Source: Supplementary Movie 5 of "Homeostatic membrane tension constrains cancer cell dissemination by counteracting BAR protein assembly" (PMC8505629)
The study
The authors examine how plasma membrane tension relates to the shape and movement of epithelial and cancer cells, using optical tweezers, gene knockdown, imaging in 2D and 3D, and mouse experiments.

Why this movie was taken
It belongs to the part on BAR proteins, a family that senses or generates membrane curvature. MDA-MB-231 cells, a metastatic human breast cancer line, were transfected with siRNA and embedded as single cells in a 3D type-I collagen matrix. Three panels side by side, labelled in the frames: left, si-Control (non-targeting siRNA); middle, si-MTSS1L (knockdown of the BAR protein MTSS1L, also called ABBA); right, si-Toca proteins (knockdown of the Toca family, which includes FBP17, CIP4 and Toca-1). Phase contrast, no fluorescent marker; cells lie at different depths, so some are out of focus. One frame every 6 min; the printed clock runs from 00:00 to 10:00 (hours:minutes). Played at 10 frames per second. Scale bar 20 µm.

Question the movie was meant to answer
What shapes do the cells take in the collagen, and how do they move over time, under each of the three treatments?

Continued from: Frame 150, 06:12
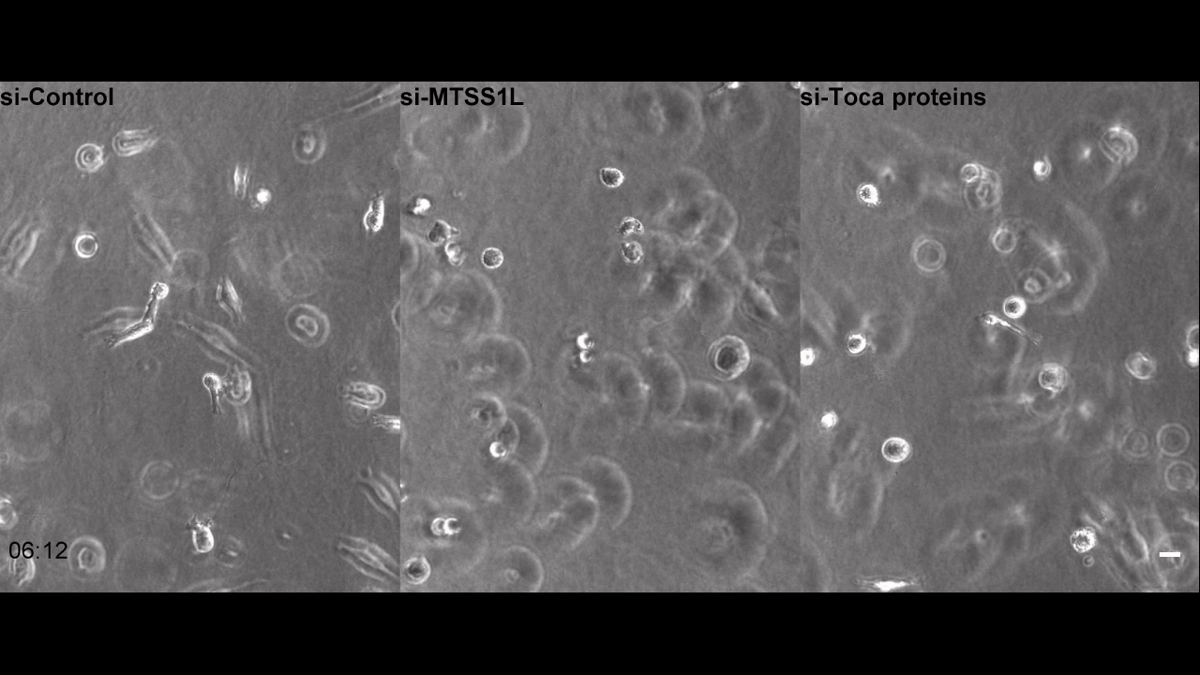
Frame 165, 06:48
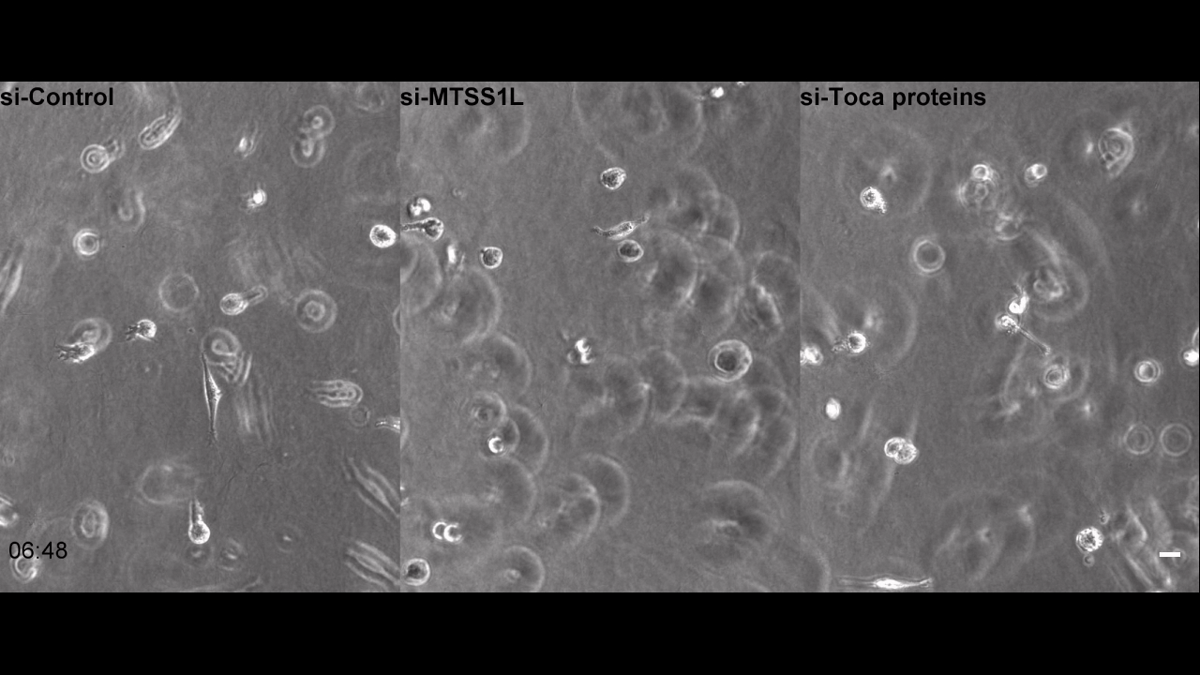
Control cells switch quickly between gripping, releasing and choosing a new direction. The two touching cells, daughters of different divisions, separate within 6–12 minutes: the older one travels on, while the younger compacts and by 06:48 bears short spikes pointing after it, so the contact was brief or only overlap. The former 165-µm spindle, now a teardrop, grows a second process opposite its first and becomes a spindle again, about 90 µm long, its body moving little. Another cell's bundle of spikes gives way to one tapering process, as if one front wins the actin supply. The elongated cell at the field edge rounds up by 06:42.

One MTSS1L-depleted cell of the formerly lobed pair protrudes from 06:24 and is a roughly 50-µm spindle by 06:48; its partner stays round. The other protrusive cell settles on one process of about 30 µm toward the field edge. Earlier withdrawal therefore did not mean permanent failure: extension is delayed, or knockdown varies between cells.

Two round Toca-depleted cells become two bodies, at 06:18 and 06:42, as in cytokinesis, so their roundness was mitotic. In the first pair, beside the slender cell, one daughter sends out thin processes from about 06:42, some 25 minutes later, while the other stays small and round. Repolarisation after division is thus possible here at a control-like pace. A spindle at the field edge lengthens.

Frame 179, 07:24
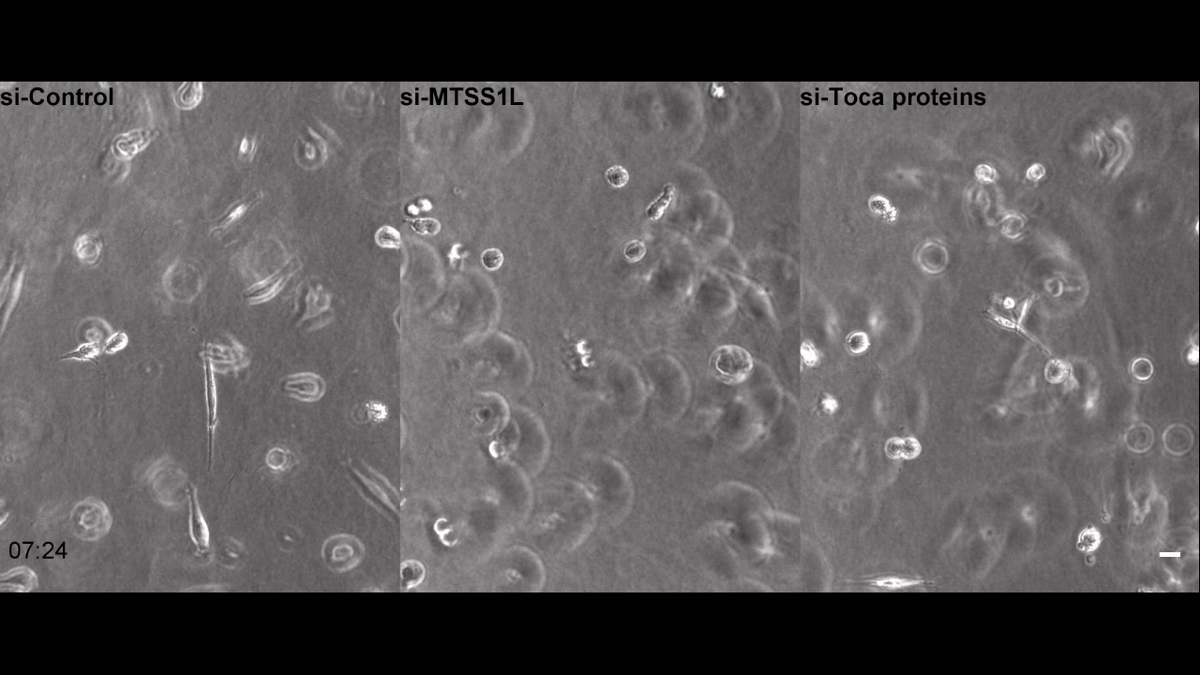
Control cells keep coupling polarity to movement. The compact cell whose spikes pointed after the older daughter travels about 30 µm that way and meets or overlaps her again by 07:24, so their separation was temporary. Another compact cell pushes out a process from 07:06 and is a spindle by 07:24, displaced about 25 µm, while the former 165-µm cell stretches to roughly 120 µm with little net travel, probably still gripping at both ends.

The MTSS1L-depleted spindle now completes a migration cycle: it stretches along one axis by 07:00–07:06, then its rear draws in and it compacts, its body about 50 µm forward. A second cell draws up behind its process from 07:06 and shifts a shorter distance toward the field edge. At least these cells can grip, extend and contract, so delayed repolarisation or incomplete knockdown fits better than lost motility. Most focused neighbours stay round and in place.

A Toca-depleted cell tapers around 07:06–07:18, then compacts again after a small shift. The slender cell grows a process opposite its long one yet stays put, and the spread daughter beside it becomes a thin strap by 07:18 while her sister stays round. The other divided pair remains round and touching after 40 minutes.

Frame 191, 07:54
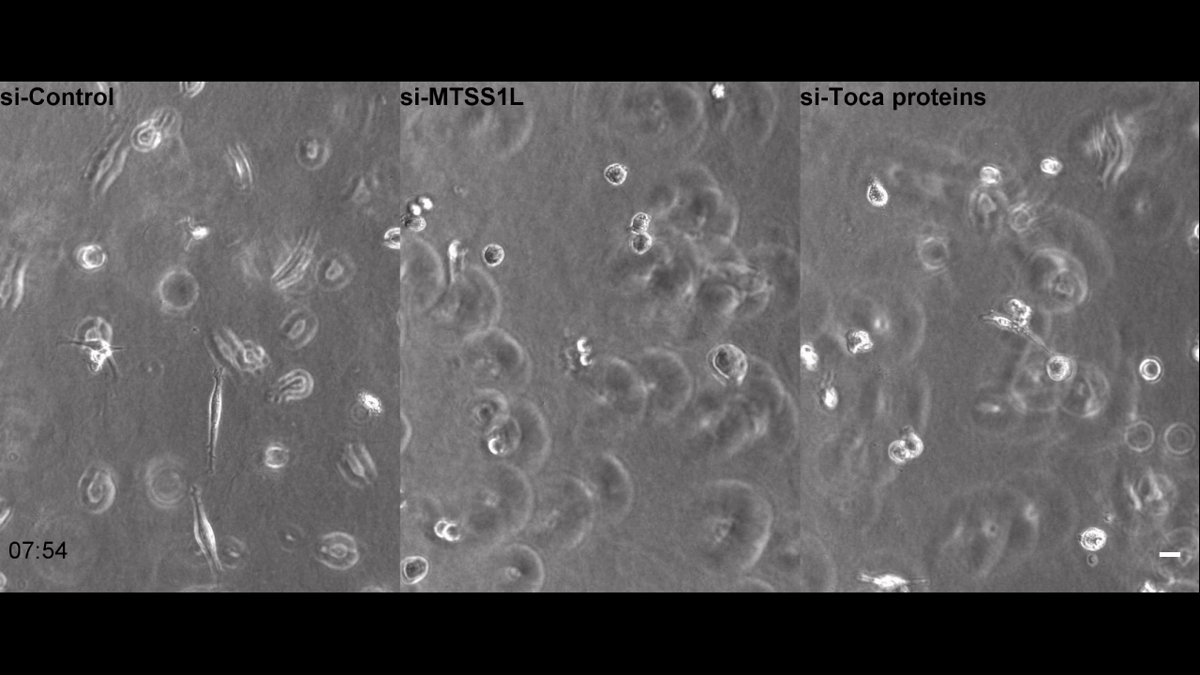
Control cells are retracting and then re-selecting their fronts. The elongated cell above the centre keeps its length until 07:42, then draws in its rear within about 6 minutes; by 07:54 it is compact with forked processes ahead, roughly 30 µm on. The 120-µm spindle abruptly loses its upper process by 07:30, probably an adhesion giving way, and its body shifts about 20 µm before a new process regrows there. The two cells that met compact together, then radiate thin spikes by 07:48, as if several actin-rich protrusions are competing before one axis wins.

The motile MTSS1L-depleted cell stretches back toward its round partner, touches or overlaps it by about 07:42, and rounds up beside it. Its earlier advance is thus largely reversed: it can move, but without persistence.

Toca-depleted cells roughen rather than travel: the pair from 06:42 becomes irregular but stays together about 70 minutes after division, the slender cell keeps its long process without moving, the strap-like daughter beside it thickens and curls, and the edge spindle shortens by 07:54.

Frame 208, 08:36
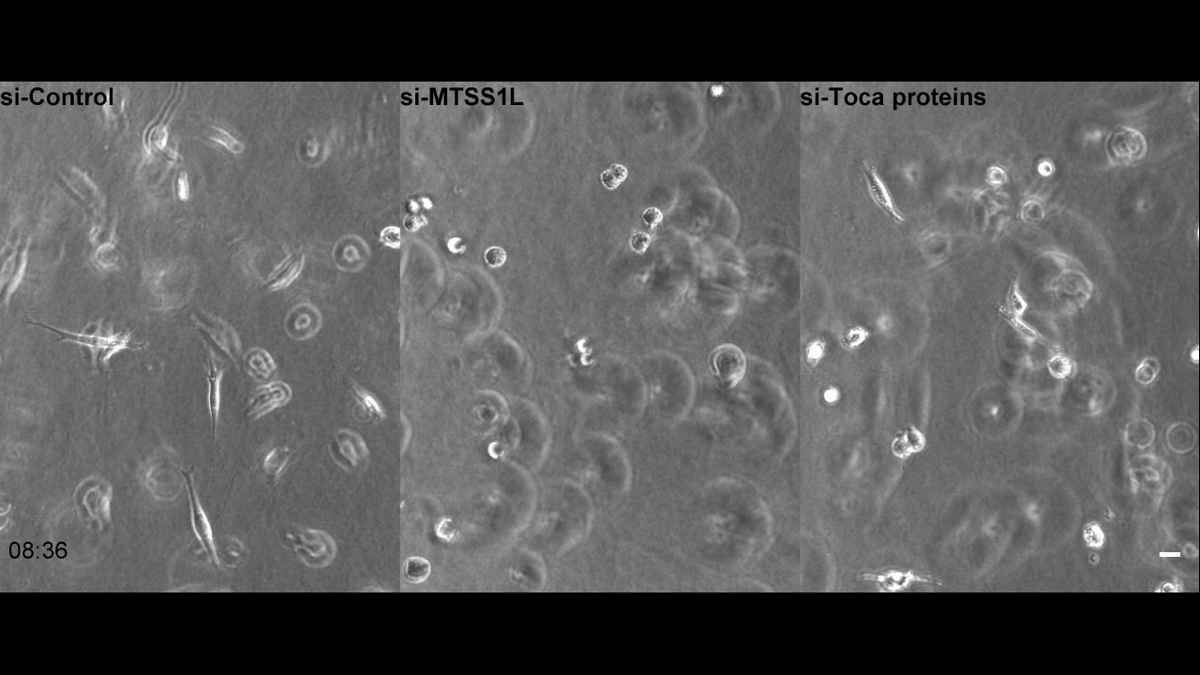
Control cells resolve competing fronts into a single axis and then travel along it. The two overlapping cells that had radiated spikes now carry one dominant forked process, growing from 08:00 and giving the pair a span of about 115 µm. The compact cell with the forked front creeps until 08:24, then steps about 25 µm in two frames. Another elongated cell rounds by 08:12–08:18 and is stretched along a different axis by 08:30, too fast for a division, so this is probably adhesion release and a new front.

The MTSS1L-depleted daughters from 02:42, which had shared one outline for about three hours, show as two bodies again by 08:06. They are still round and touching more than five hours after dividing, and a second division so soon is unlikely. A teardrop-shaped cell compacts by 08:30, while the formerly motile cell only edges away from its partner.

The Toca-depleted cell that had tapered briefly before extends again from 08:06 and becomes a spindle of about 65 µm, held to 08:36 with little travel. A daughter from 06:18, beside the slender cell, also draws out a long tapering process from 08:12. A deeper elongated cell rounds, and the pair from 06:42 remains together nearly two hours after division.

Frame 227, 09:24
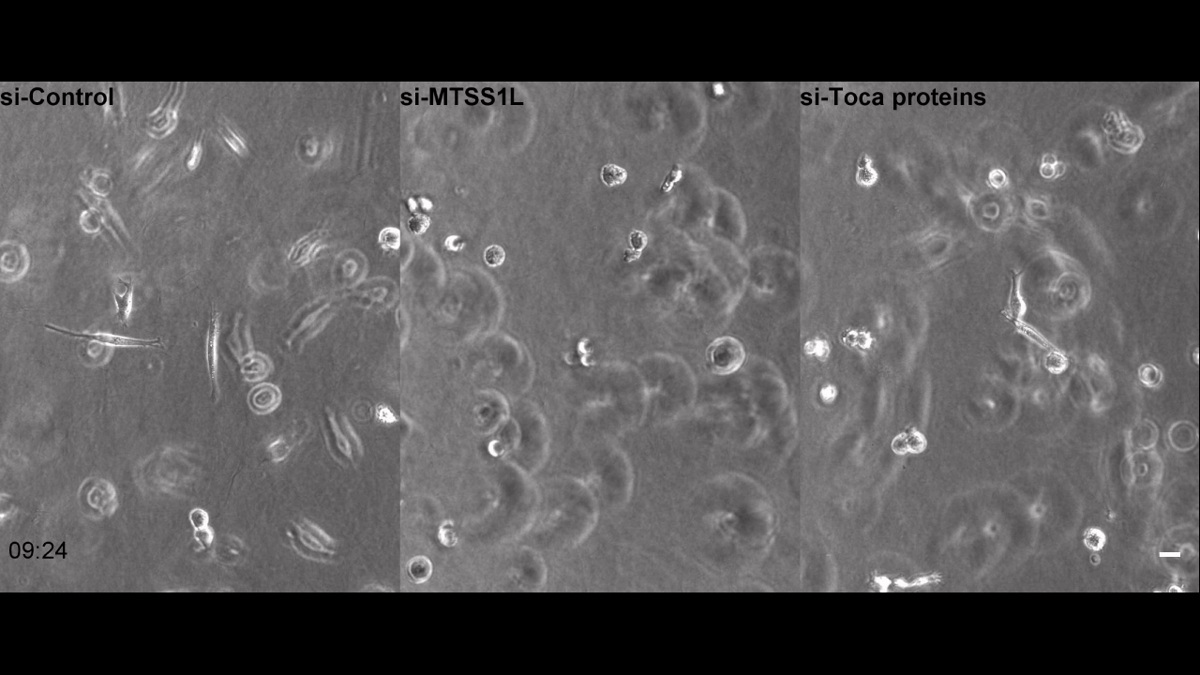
Control cells use compact, rounded phases either to divide or to choose a new axis. The lower spindle keeps its length until 08:48, is a bright oval by 09:00 and two touching bodies by 09:18, so this rounding was mitotic. The oval and its daughters lie along the old spindle axis, as reported for these cells in collagen, where shape before division predicts the division axis (PMC4872764). The central spindle also compacts by 08:48, but bears competing spikes at 09:00 and is an 80–90-µm spindle by 09:18, roughly 45 µm from its start. It rebuilds too fast for a division, probably through adhesion release followed by renewed actin-driven extension. The two overlapping cells part by about 09:12: one stays stretched, up to about 140 µm at 09:06, while the other compacts on a different axis. A deep round cell also elongates.

The motile MTSS1L-depleted cell leaves its partner again, thinning by 09:00–09:06 and moving about 40 µm before shortening. It thus retains motility, whereas most focused neighbours stay round and in place.

The Toca-depleted spindle collapses between 08:48 and 09:00, its body shifting only about 20 µm, so its extension was temporary. The elongated daughter and the slender cell beside it keep their length but hardly move.

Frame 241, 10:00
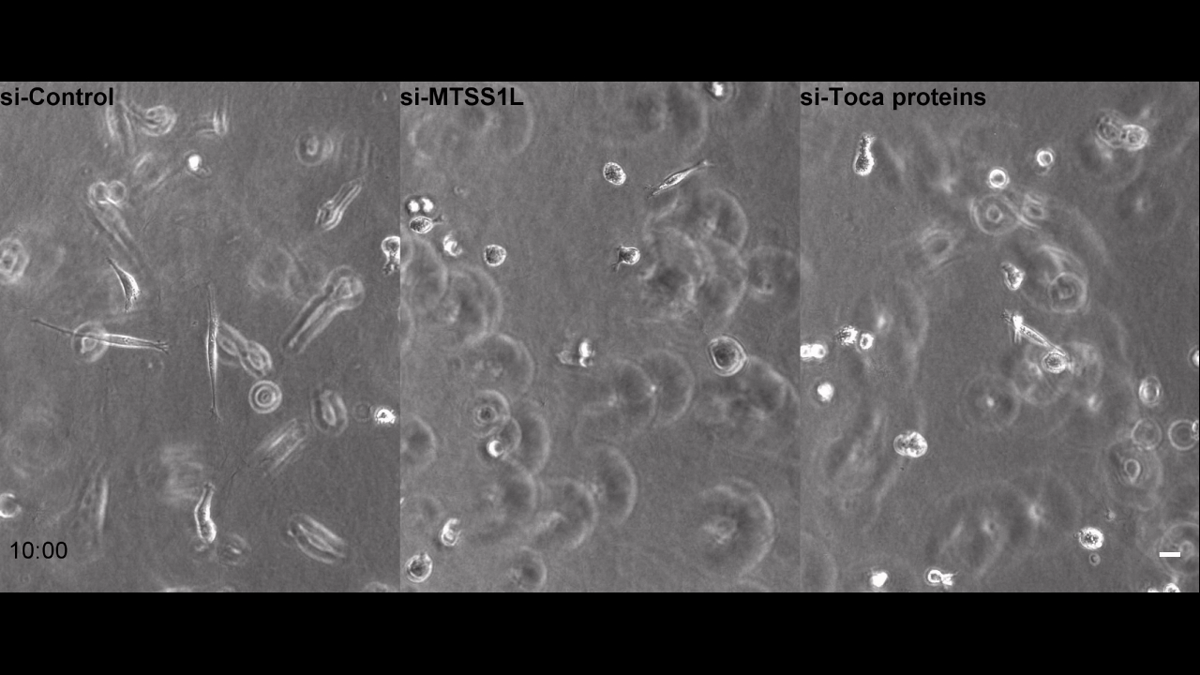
Control cells repolarise quickly up to the end. The newly divided pair grows processes by 09:36, about 20 minutes after division, and stretches into a joined form about 80 µm long by 09:48–09:54, shortening slightly by 10:00. The compact cell that left the long one roughens at 09:42–09:48 with several short projections, then has one tapering process by 09:54, as expected if one actin-rich front wins. The central spindle lengthens at both ends from about 100 to 130 µm while its body stays put, probably held by balanced grips.

The motile MTSS1L-depleted cell re-extends from 09:48 into a spindle of about 60 µm. A few neighbours make only short protrusions, and most stay round.

In the Toca-depleted gel, the elongated daughter beside the slender cell stretches to about 60 µm by 09:36, then releases its rear and compacts by 09:48, its body about 30 µm from where it had sat. Her slender neighbour stays in place. This is extension, release and a short advance, so the cycle can still be completed here.

Over ten hours, controls sustain elongation and travel best; both knockdowns reduce persistence without abolishing protrusion or division. Out-of-focus cells prevent a firm ranking, and tension was not measured here.

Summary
MDA-MB-231 cells move through collagen by repeating a cycle: a protrusion extends and grips, the body stretches, and the rear releases and contracts, probably driven by actin, integrins and actomyosin. Control cells ran this cycle throughout. A rounded cell polarised and travelled by 01:00, then reversed by 02:24; stretching and shortening alternated at 01:36–02:24, and rears released around 05:18–06:12. Long spindles often stayed in place, probably held by opposing grips. Division interrupted the cycle at about 02:18, 04:24 and 09:18, and daughters usually regrew processes within about 20–40 minutes.

MTSS1L-depleted cells in focus mostly stayed round and in place, although they divided and made short, withdrawn protrusions. One member of a touching pair became a spindle at 06:48, moved about 50 µm by 07:24, returned to its partner, then left again by 09:24. A second grew thin processes from 05:06 and shifted a short way toward the field edge by 07:30.

Toca-depleted cells were more changeable, but their elongation was usually temporary and gained little ground. A daughter born at 06:18 spread within about half an hour, elongated from 08:12 and advanced about 30 µm by 09:48. At 10:00 long spindles were common in the control and rare among focused knockdown cells.

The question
The movie answers this partly. Control cells take spindle, forked and teardrop shapes, round up briefly, and travel tens of micrometres with changes of direction (01:00–04:18, 06:12, 08:36, 10:00). MTSS1L-depleted cells in focus are mainly round and nearly stationary from 00:00 to 10:00, with two exceptions (05:06–07:30, and 06:48–07:24 with 09:24–10:00). Toca-depleted cells are mixed, mostly compact by 03:24, with transient elongation (04:18, 08:36) and small shifts, although one cell ended nearly 80 µm from its start.

Over one-hour steps, trackable bodies shifted by a median of about 16 µm in the control, 7 µm with Toca knockdown and 3 µm with MTSS1L knockdown. The contrast with the control is clear and agrees with the halved motility of MDA-MB-231 cells depleted of CIP4, a Toca protein (PMC4496225). The ranking of the knockdowns is provisional. Each treatment has one field, many cells are out of focus, some still bodies may be dead, and neither knockdown level nor membrane tension is shown.

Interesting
First, MTSS1L-depleted daughters seem slow to repolarise. Control daughters regrew processes within about 20–40 minutes, whereas the MTSS1L-depleted pair born at 02:42 stayed compact and together to 10:00. Toca-depleted daughters differed: one sent out processes about 25 minutes after dividing, while another pair stayed together for over three hours. MTSS1L may help restart protrusion after mitosis. Confidence is low to moderate because there are few pairs. Time repolarisation in many labelled divisions, with siRNA-resistant rescue.

Second, elongation and travel are separable. The 165-µm control daughter barely moved until its rear process gave way from 05:18; its body advanced only by 06:12, and it later stretched to 120–130 µm in place again. Rear detachment may therefore limit speed. Confidence is high for the uncoupling and low for the cause. Image adhesions and collagen displacement, and perturb myosin II.

Third, the motile MTSS1L-depleted cell reversed its path although most neighbours stayed still. A control cell also reversed, at about 02:24, so reversal alone is not a knockdown effect. The cell may have residual MTSS1L, or depletion may impair persistence more than motility. Confidence is high for the behaviour and low for the cause. Track knockout cells, or measure MTSS1L in each tracked cell.

